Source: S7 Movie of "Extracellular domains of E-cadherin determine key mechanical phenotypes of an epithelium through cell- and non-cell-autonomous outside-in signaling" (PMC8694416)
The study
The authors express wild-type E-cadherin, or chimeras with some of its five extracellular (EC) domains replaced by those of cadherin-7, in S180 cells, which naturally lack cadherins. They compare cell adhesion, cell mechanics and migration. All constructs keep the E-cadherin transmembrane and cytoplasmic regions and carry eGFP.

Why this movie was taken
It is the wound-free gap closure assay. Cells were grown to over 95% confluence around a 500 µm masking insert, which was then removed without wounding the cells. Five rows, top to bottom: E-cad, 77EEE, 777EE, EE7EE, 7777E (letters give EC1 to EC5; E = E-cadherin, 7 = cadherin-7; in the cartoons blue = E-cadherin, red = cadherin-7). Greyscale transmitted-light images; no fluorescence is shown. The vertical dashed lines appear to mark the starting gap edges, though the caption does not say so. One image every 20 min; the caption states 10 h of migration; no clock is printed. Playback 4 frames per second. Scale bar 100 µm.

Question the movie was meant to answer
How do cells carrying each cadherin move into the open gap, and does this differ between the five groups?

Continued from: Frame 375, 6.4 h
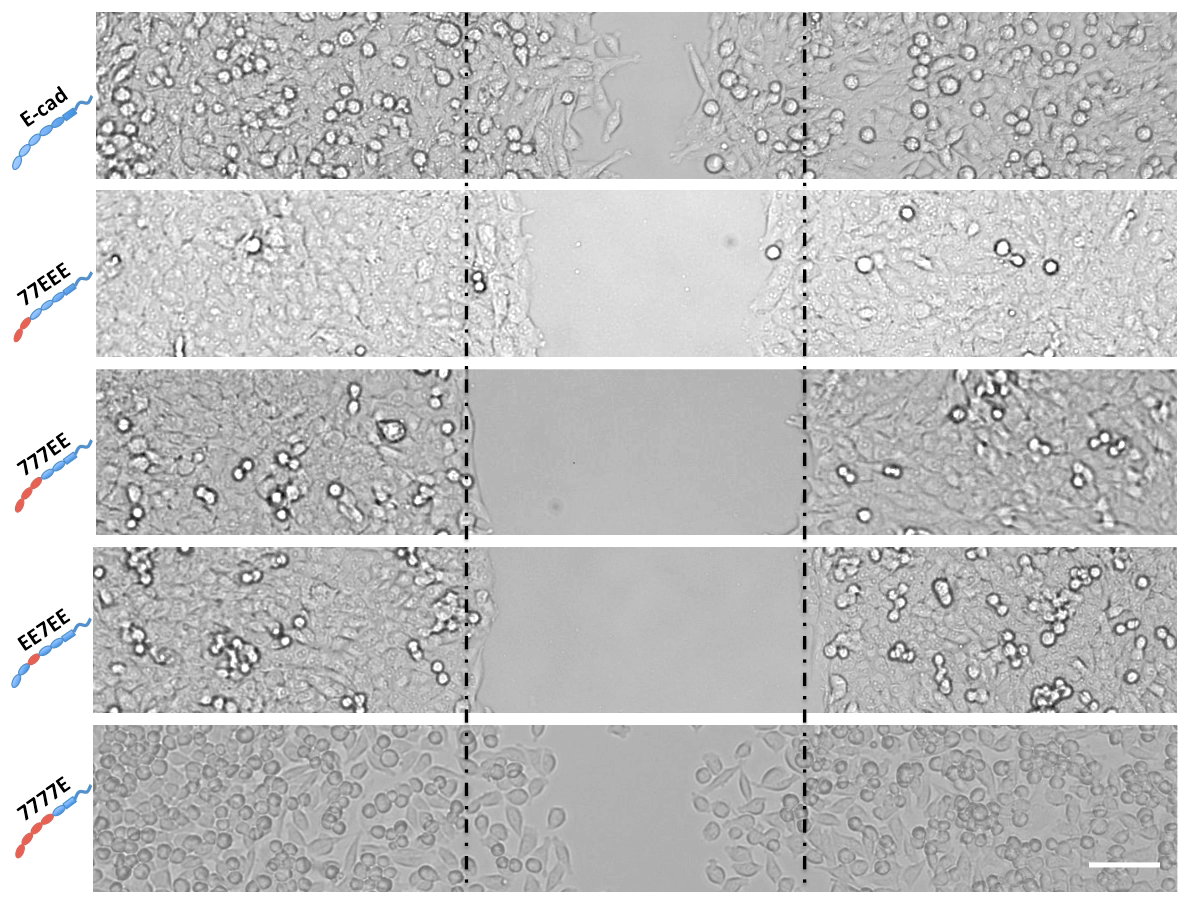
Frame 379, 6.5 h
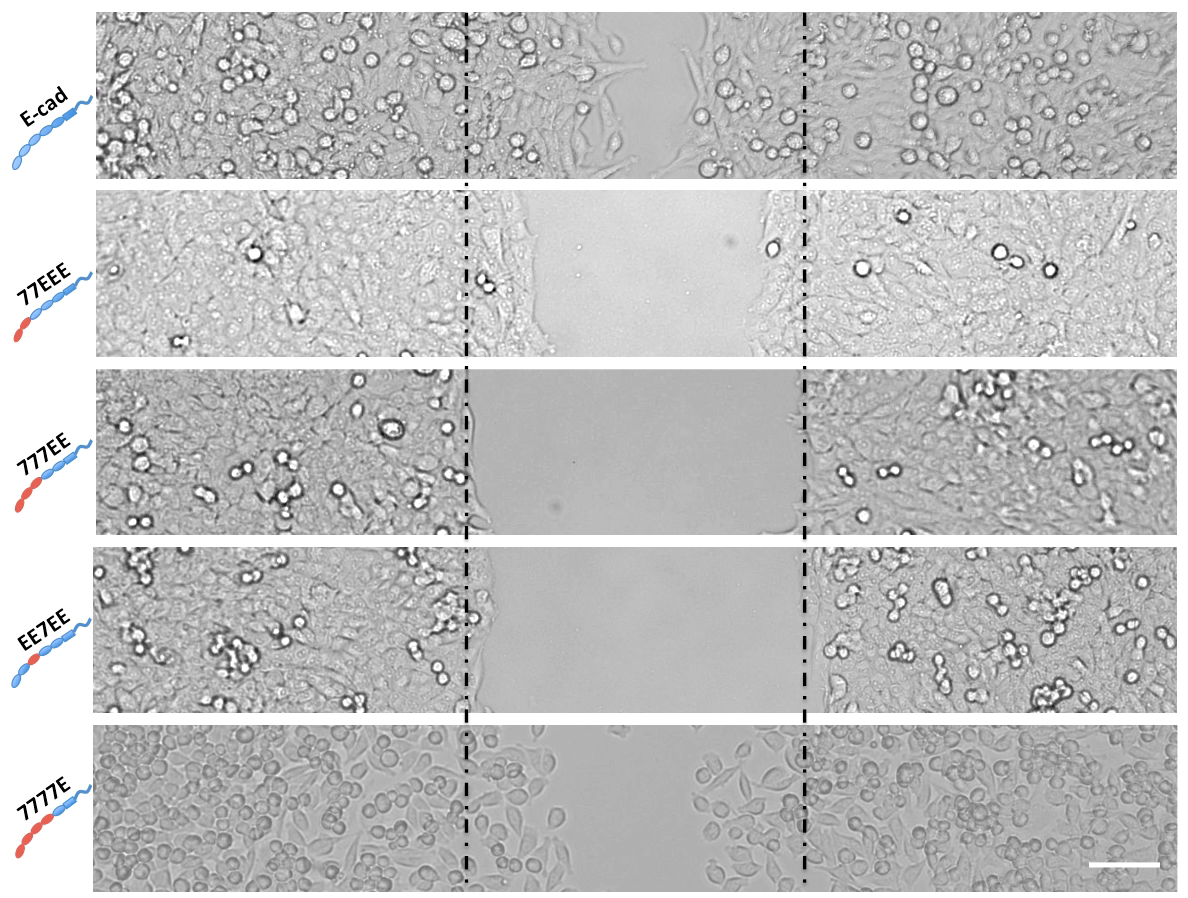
E-cad cells keep probing ahead of their bodies, and processes from opposite fronts now approach each other. The long tip on one side stays extended, gaining roughly 10 µm, while thin processes from both fronts narrow the space between them to a few tens of micrometres, with no contact visible. The leading spindle moves mainly along the border, but many nearby cells shift the same way, so this is partly field drift, not steering.

77EEE cells fill in the bays between the small spikes along one margin. The sheet there moves forward roughly 5-15 µm, up to about where the spikes had reached, and leaves a smoother edge, while the other side barely gains. Protrusions probably gripped first and the bodies caught up, with edge tension straightening the outline.

A 777EE pair behind the stalled margin, already present for about two hours, now shows as two more distinct round bodies side by side. This fits daughters that fail to respread better than cytokinesis still under way. Round cells nearby become irregular, perhaps respreading or blebbing, without advancing the margin.

EE7EE and 7777E repeat the previous image, so neither can be judged to have paused.

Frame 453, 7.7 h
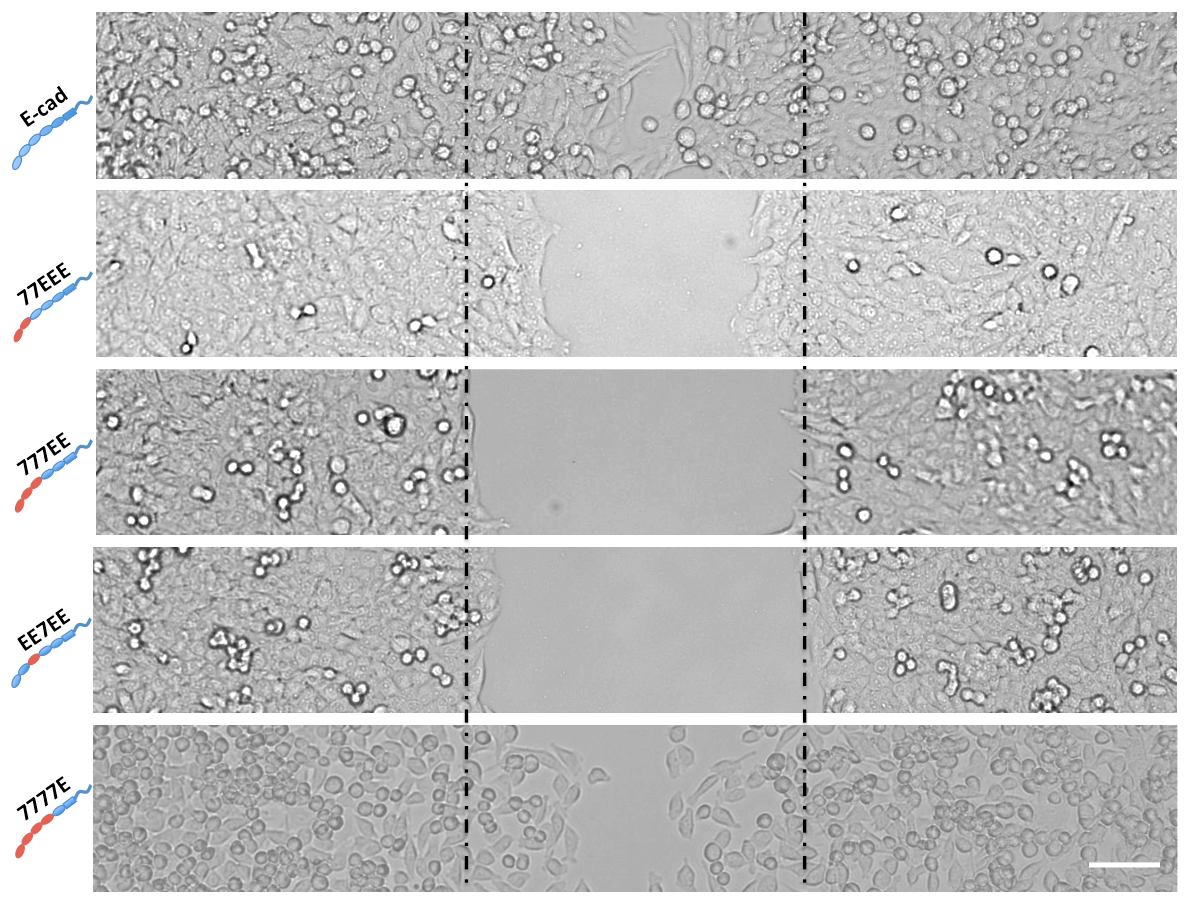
E-cad cells have now brought their opposite fronts together along part of the gap. Long leading processes first reach the other side at about 7.1 h, then spindle-shaped cells follow and overlap or touch those opposite, leaving a partly enclosed bare pocket. New cadherin bonds could form here, but transmitted light cannot show them. The round cell in the pocket is the spindle that had led alone: it shortened and rounded up as the fronts met, probably losing its grip on the substrate, though mitotic rounding is possible.

77EEE cells add roughly 15-25 µm per side and lose their smooth margin again to pointed protrusions between curved edges. The round cell at one front is gone where a pointed cell now sits, so it probably respread.

7777E cells narrow their gap as polarised individuals. The angular cell far ahead came from outside the view and moved largely along the gap, so its position does not measure either front's advance.

777EE edge cells extend pointed processes up to about 20-30 µm, but their bodies barely follow, so protrusion alone is not enough. EE7EE stays stalled, its round clusters rearranging without spreading.

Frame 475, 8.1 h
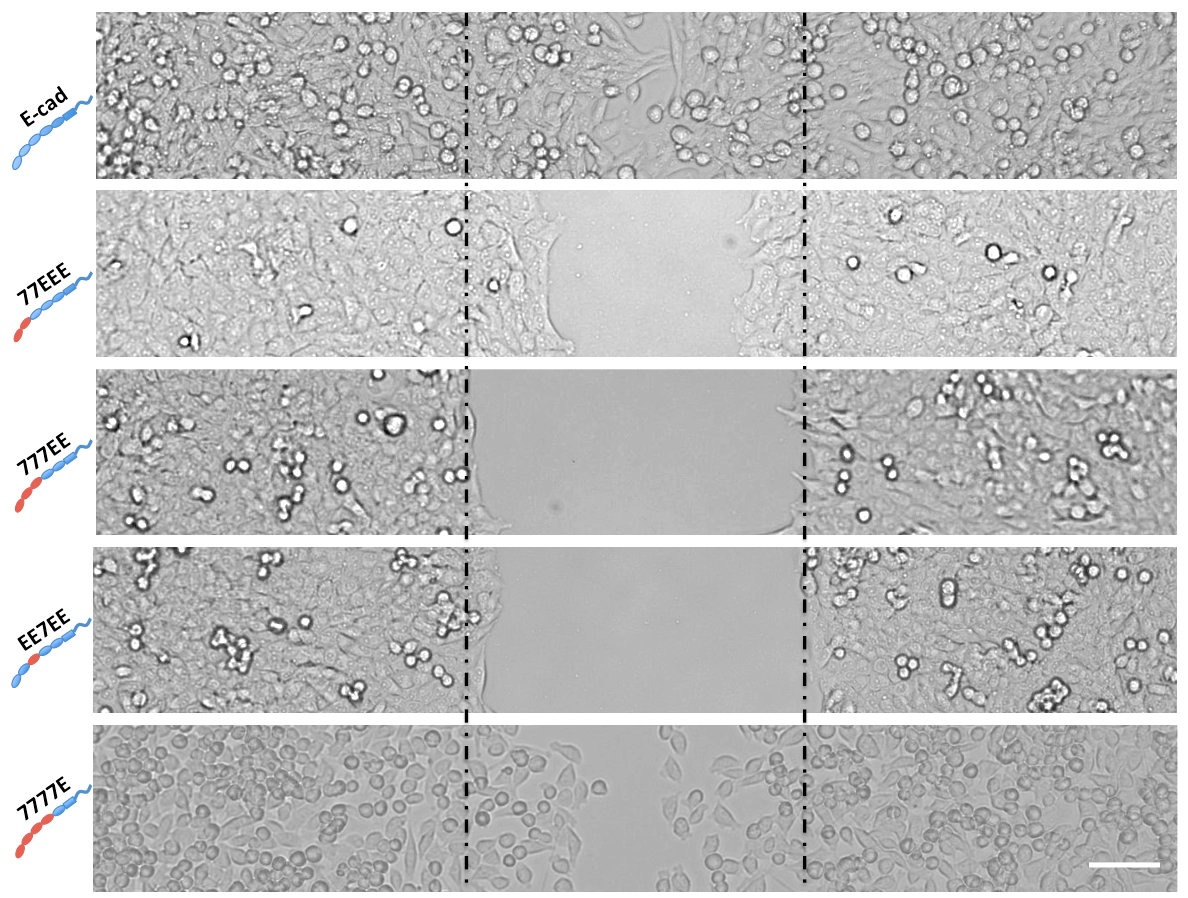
E-cad cells are now consolidating the bridge across their gap. Several tapered processes from one side converge on elongated cells lying along the meeting zone, and cell bodies crowd in as the bare pocket below shrinks. The convergence suggests pulling on a shared attachment, perhaps new cadherin contacts, though crawling over one another could look similar. Round cells still line the pocket without clearly spreading.

77EEE fronts gain little, but two cells behind the edge round up sharply from one image to the next, that is within about 20 min, fitting mitotic entry. A nearby bright cell loses its rounded outline and flattens. Much of this layer's change is therefore cell turnover in shape rather than advance.

The far-ahead 7777E cell draws in its angular form and becomes compact and round again, as it was when it entered, so it seems to alternate between polarised and unpolarised states; a few opposite leaders creep inward separately.

777EE and EE7EE margins remain stalled despite persistent 777EE processes. EE7EE round cells again regroup, and some appear at one border without entering the gap.

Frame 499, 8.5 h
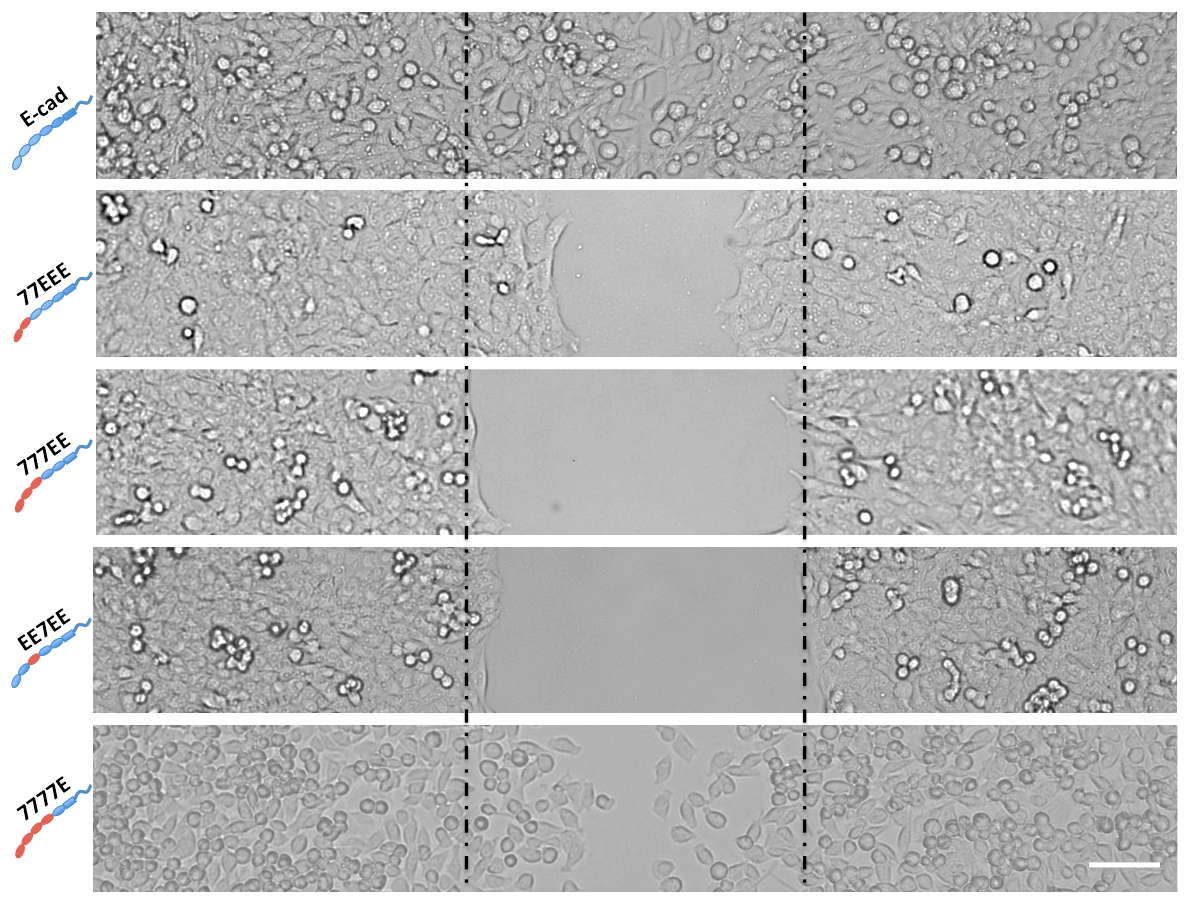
E-cad cells have nearly closed their gap. Over two successive images, neighbours fill the pocket below the bridge with spindle-shaped and polygonal bodies, leaving only small bare patches between them. Tapered cells still converge on one point of the seam, but around it the layer is more even, so spreading and crawling now do more than long-range probing. Whether the opposite fronts have formed cadherin junctions remains unseen, and many round cells persist in the seam.

77EEE fronts add only about 10 µm per side, still joined. Behind one, a cell that had rounded by 8.1 h becomes a closely apposed pair, supporting mitosis; another does the same after rounding one image later. A knobbly cluster also appears abruptly, possibly blebbing or dying cells.

A large round 777EE cell breaks into a knobbly cluster between the last images, probably apoptosis, though violent blebbing could look similar. 777EE and EE7EE margins stay stalled. 7777E cells barely advance; the far-ahead cell remains round while one opposite flattens into an angular shape.

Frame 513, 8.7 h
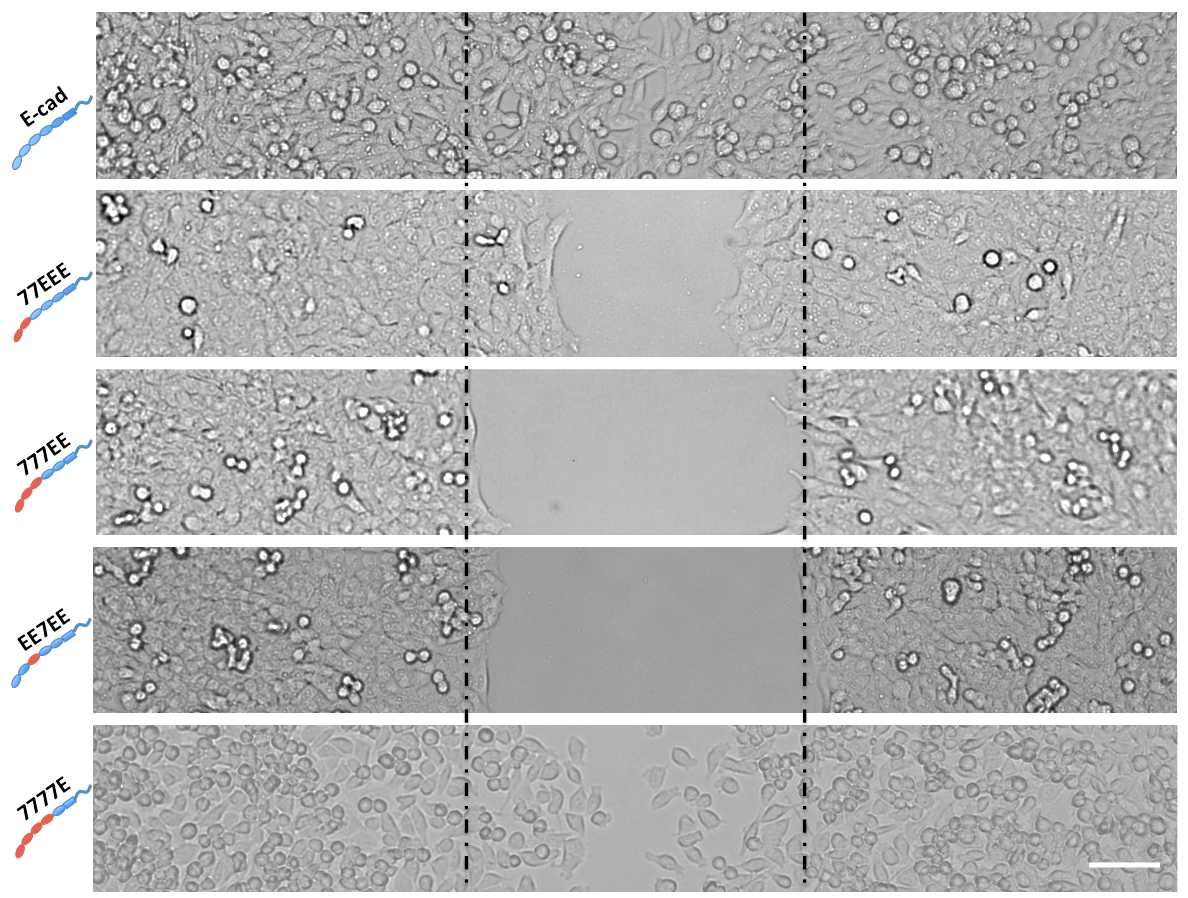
The 7777E cells keep their individual motility, but little of it carries the fronts closer together. A leader on one side turns from an oblique angular shape into an upright, kite-like one, and a round cell nearby shifts roughly 20-25 µm, mostly along the gap. Across from them, one cell becomes angular and moves about 10-15 µm inward, while another slides along the border. Each cell probably repolarises on its own: without strong neighbour contacts, displacement spreads over many directions, and the bare strip narrows only slightly.

EE7EE cells again rearrange where they already are. Round cells behind the margins pack into tighter, more elongated clumps, while the thin, flattened lobe at one border makes no clear advance. The round cells still adhere to one another but lie over a flat, spread layer, and it is the spread cells that form the edge. The stall at the margin therefore needs its own explanation, such as weak traction or edge cells held back by neighbours, and the round clumps do not settle it.

E-cad, 77EEE and 777EE repeat the previous image, so they give no new evidence of pausing.

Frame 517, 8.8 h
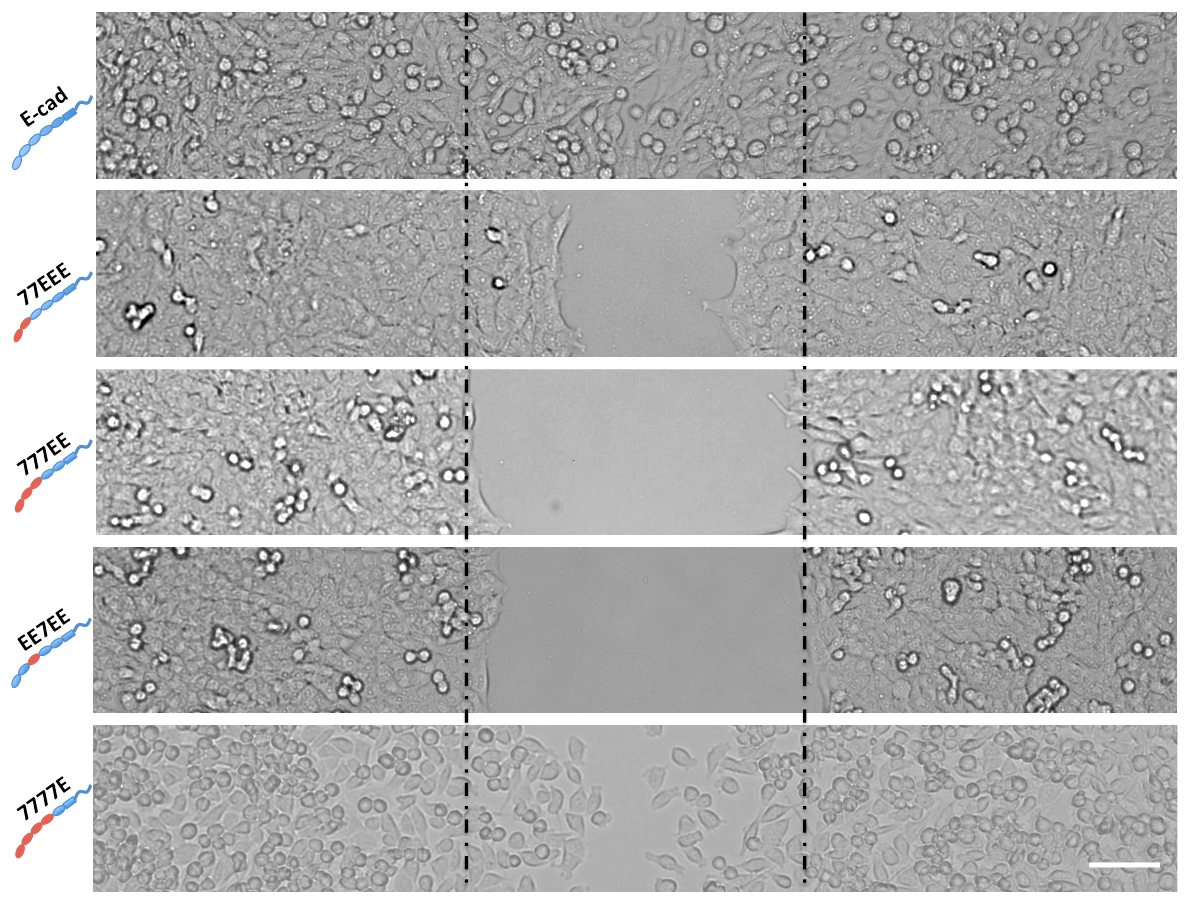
77EEE cells keep closing their gap as joined sheets, and the edge remodels unevenly. On one side, a pointed protrusion extends about 15-20 µm further, while the curved margin beside it gains only about 5 µm. The tip is probably a traction point and the arc a contractile edge spanning neighbours. The opposite long arc fills in by roughly 10 µm.

Behind these fronts, two large round cells are each replaced by two touching bodies, and an irregular bright pair flattens into angular cells, consistent with division and daughter respreading. Another round cell becomes an elongated, knobbly chain, so blebbing remains possible there. The knobbly cluster reported at 8.5 h is gone from its site and a similar one lies elsewhere, so it was probably loosely attached or floating.

777EE processes persist but barely lengthen, although round cells behind them rearrange. E-cad cells retain a filled seam while round cells shift over it. EE7EE and 7777E repeat the previous image, giving no new evidence.

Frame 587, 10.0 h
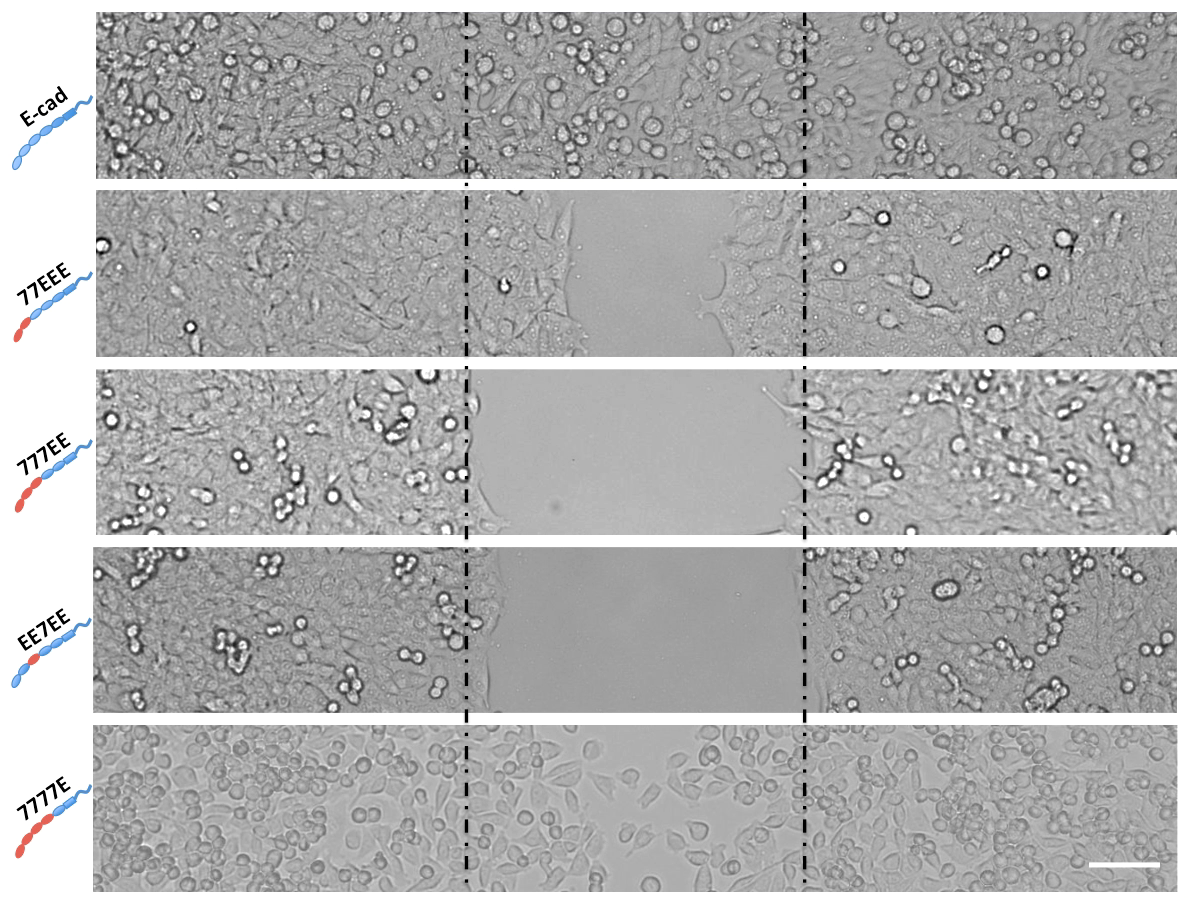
The 7777E cells now populate the gap as individuals. Leaders from both sides scatter across the strip that separated them, round, pear-shaped or angular, with bare substrate between. The fronts interpenetrate without joining, as expected if weak cohesion frees cells to move but not to seal a sheet. E-cad cells keep a crowded, filled seam, with about as many round cells on it as before.

77EEE cells gain roughly 10-20 µm. Their main pointed protrusion broadens and forks, with concave arcs on both sides and a second point beyond one arc, probably traction points around a tensed edge, while roughly 200 µm stays open. Several cells behind this front round up, probably for mitosis.

One 777EE process lengthens 10-15 µm but its margin holds. EE7EE gains little, its border lobe thinning. A two-lobed EE7EE oval, present as a joined pair since the first hours, shortens and turns without separating or flattening, so it is more likely a stable doublet than a cell dividing now. Since EE7EE retains E-cadherin EC1-EC2 yet stalls, while 7777E moves, advance does not simply follow the main adhesive domains; EC3 may matter, though clone differences could contribute. The last new images come at about 9.4-9.6 h and are then held, so the stillness at the end is not a plateau.

